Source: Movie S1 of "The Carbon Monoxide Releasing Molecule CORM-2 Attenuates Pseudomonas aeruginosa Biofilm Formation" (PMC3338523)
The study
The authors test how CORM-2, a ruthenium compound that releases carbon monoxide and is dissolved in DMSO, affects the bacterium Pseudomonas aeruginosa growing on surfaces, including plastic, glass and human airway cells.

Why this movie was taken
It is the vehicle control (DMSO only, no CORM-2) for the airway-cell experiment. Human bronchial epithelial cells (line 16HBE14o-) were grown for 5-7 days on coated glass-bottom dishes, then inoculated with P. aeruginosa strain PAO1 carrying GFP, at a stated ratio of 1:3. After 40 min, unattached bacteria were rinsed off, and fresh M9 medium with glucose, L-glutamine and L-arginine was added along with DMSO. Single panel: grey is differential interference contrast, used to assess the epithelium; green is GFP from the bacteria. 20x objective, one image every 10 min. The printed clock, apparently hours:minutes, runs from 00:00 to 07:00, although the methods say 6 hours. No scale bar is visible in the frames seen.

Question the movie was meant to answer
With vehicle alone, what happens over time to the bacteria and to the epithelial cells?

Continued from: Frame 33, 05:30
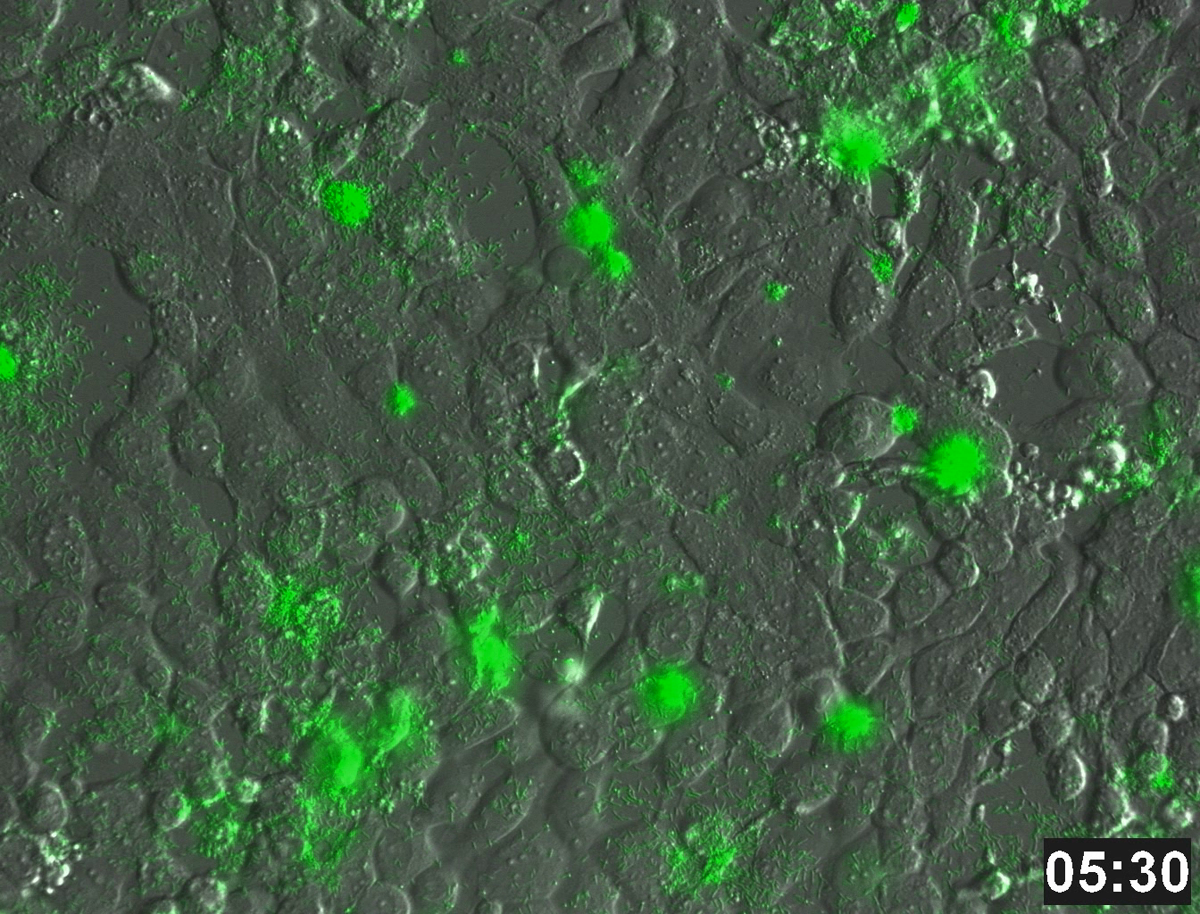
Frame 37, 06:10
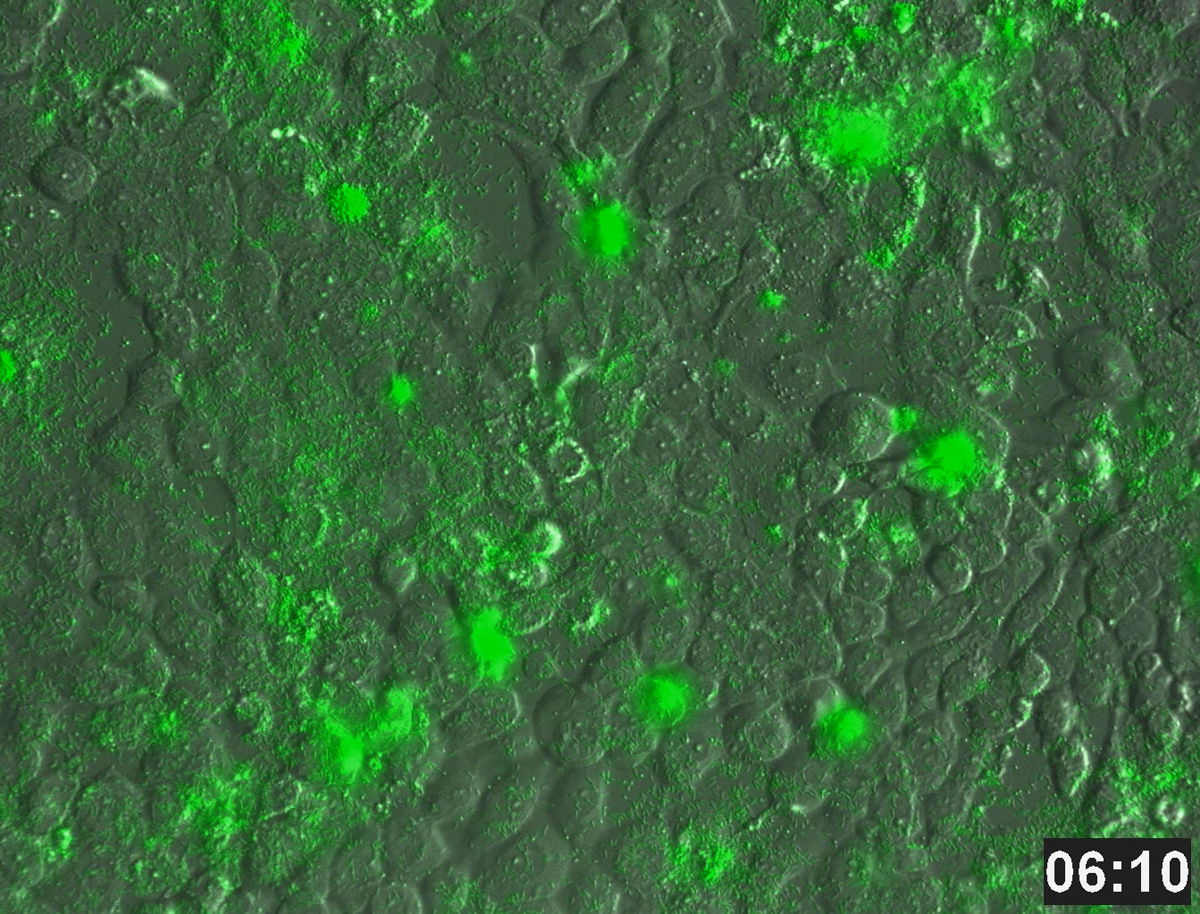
PAO1's growth is now mainly in the dispersed population rather than in the compact colonies. Individual rods thicken steadily over the epithelium, with a local surge between 06:00 and 06:10 over the upper-left and left cells, where dense patches form within one interval; groups of motile rods gathering there could explain this speed. Cover is still discontinuous: the centre and right remain thinly coated, and lower-right cell borders stay clear, so injured areas may favour attachment. Several dense colonies hold their size, the upper-left one loses about a fifth of its dense core, and the upper-right mass grows; two neighbouring colonies near the top fuse by 05:40. Shedding may balance division in some colonies, or nutrients may limit their interiors. The steadily rising diffuse GFP supports a growing planktonic population that keeps seeding the surface, although display scaling could add to it.

Host injury continues in patches. In the lower centre, the tethered spindle collapses by 05:50 and its remnant later becomes speckled with GFP. Bright lobes appear nearby beside a GFP patch, either a cell blebbing there or a detached body that settled. Several rounded cells remain smooth with visible nuclei; swelling is possible, but attachment alone does not show they are alive.

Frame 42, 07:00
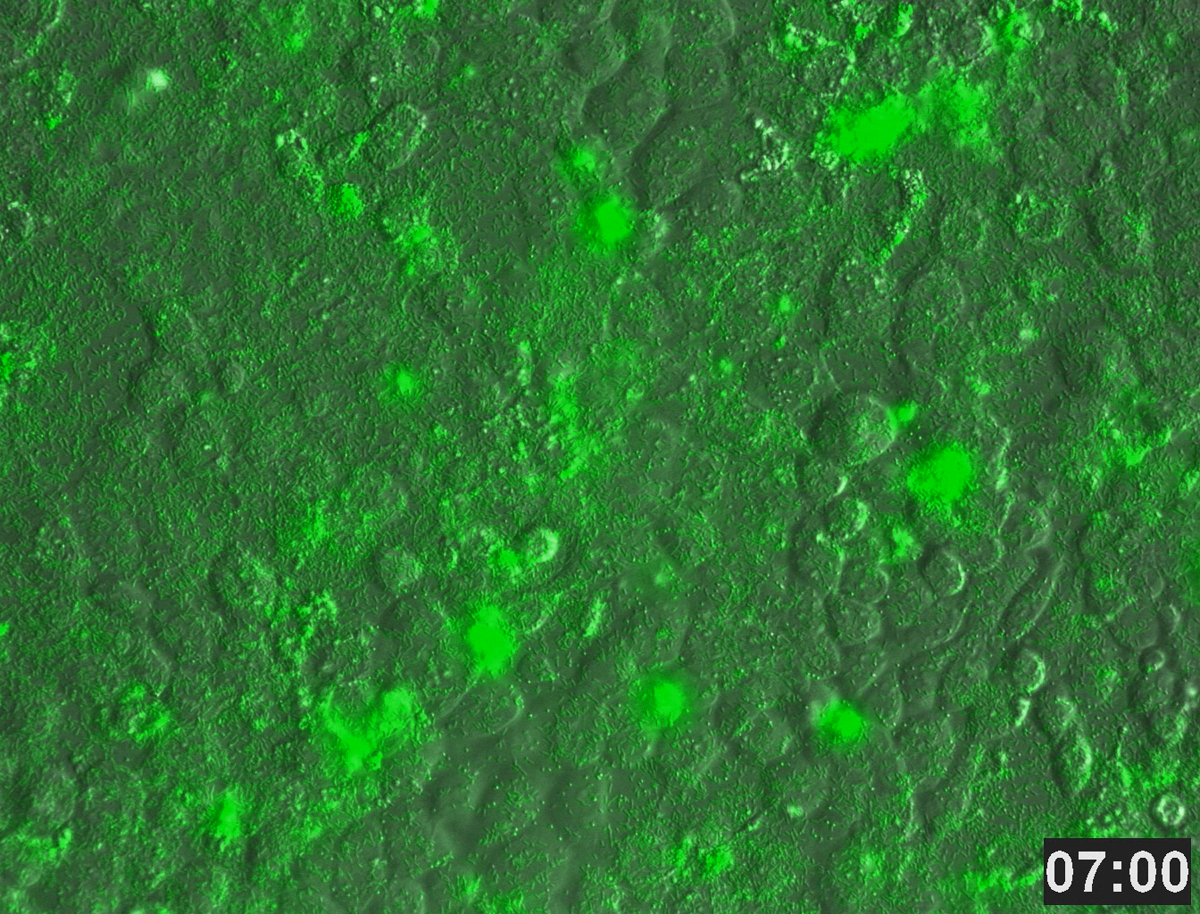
PAO1 now covers almost the whole field, and this happens mainly by dispersed rods rather than colony expansion. Rods move as well as multiply: at 06:20 a dense network gathers over the upper-left cells and along their borders, and by 06:30 it has dispersed. The centre and right fill mainly from about 06:40. Below the top-central colony, a loose GFP patch appears at 06:40, spreads toward the dead spindle remains by 06:50, then blends into the lawn, as expected if rods leave the colony or swimmers settle there. Most compact colonies barely change, although the upper-left one keeps losing its dense core while the upper-right mass broadens sideways. Local swimming or crawling, continued division and planktonic settling probably all contribute.

The central dead cells become speckled with GFP and break up by 07:00. The rounded upper-left cell is still distinct at 06:50 and gone at 07:00, so it probably detached or lysed rather than being slowly hidden. Elsewhere host borders fade beneath the rods, and loss of cells and concealment are hard to separate. Lower-right cells keep clear outlines, and the large rounded cell remains attached.

With vehicle alone, PAO1 therefore grows unchecked while the epithelium deteriorates patchily; without an uninfected run, DMSO or medium effects remain possible.

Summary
P. aeruginosa PAO1 and a living bronchial epithelium share one surface; the bacteria attach, multiply and then disperse as the host layer deteriorates. At 00:00 the sheet is nearly continuous and GFP almost absent. Through 02:10 at least five epithelial cells divide while a few contract or bleb, and attached PAO1 appears as small foci that brighten in place. By 03:10 some host cells bleb and shrivel, with or without visible bacteria nearby. By 04:10 most foci have become compact colonies, roughly tripling in area in an hour, probably by division of cohesive rods, and gaps open between retracting cells. Single rods scatter around a dead cell from about 03:20, before GFP shows them; the GFP halo is clear by 04:40, and from 05:10 rods increase steadily across the sheet. Swimmers settling from a growing planktonic population probably contribute. Several dense colonies then stop enlarging, while dispersed rods cover almost the whole field by 07:00. Type III toxins, proteases and weakened junctions could explain host injury, but none is measured here.

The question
With vehicle alone, PAO1 grows from barely detectable to near-complete coverage, and the epithelium is damaged progressively but unevenly. The movie answers the bacterial half clearly: compare 00:00, 02:10, 04:10, 05:30 and 07:00. It answers the epithelial half only partly. Blebbing at 03:00-03:10, gaps at 04:10, and contracted cells with exposed substrate at 05:30 show injury, yet at 07:00 some outlines persist, especially toward the lower right, while rods obscure others. No viability dye separates living from dead cells. In the companion movie with CORM-2, GFP stays in small colonies covering about 0.3% of the field at 07:00, against about 90% here, and most of the host sheet remains joined, although some cells contract or shrivel. That suggests bacterial growth drives much of the damage, but CORM-2 could also act on the host, and without an uninfected run DMSO and medium effects are not excluded.

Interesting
1. Several dense colonies plateau, and one at the upper left loses its core, while dispersed rods increase (05:30-07:00). Shedding may balance division, or colony interiors may be nutrient-limited. Saturated GFP could hide growth in thickness, and some colonies do enlarge; the cause is unknown. Confocal volumes, a growth-rate reporter, continuous rinsing, and flagellar or pilus mutants would test it.

2. The two central spindle cells contracted from 03:40 before any GFP was visible on them, but a GFP focus was on the upper one at 04:20, before it broke up from 04:30. Bacteria may finish off weakened cells, or weakened cells may attract or feed them; undetected rods may have come earlier. The order is moderately certain. Higher-resolution imaging with a death dye, plus laser-killed cells and chemotaxis mutants, would separate these.

3. Two cells may be blocked in division. The angular cell contracted from about 00:40, rounded without visible cleavage, carried GFP on its flank from about 02:20 and remained attached at 07:00. A cell at the right rounded from 02:40 and held a metaphase-like band from 03:20 to about 04:10 without dividing. In other work, ExoT blocks cytokinesis at several steps (PMC4447348), although a stalled metaphase would lie upstream of that, and other cells here divided near bacteria. This is speculative, from two cells. DNA and tubulin labels with exoT mutants would test it.

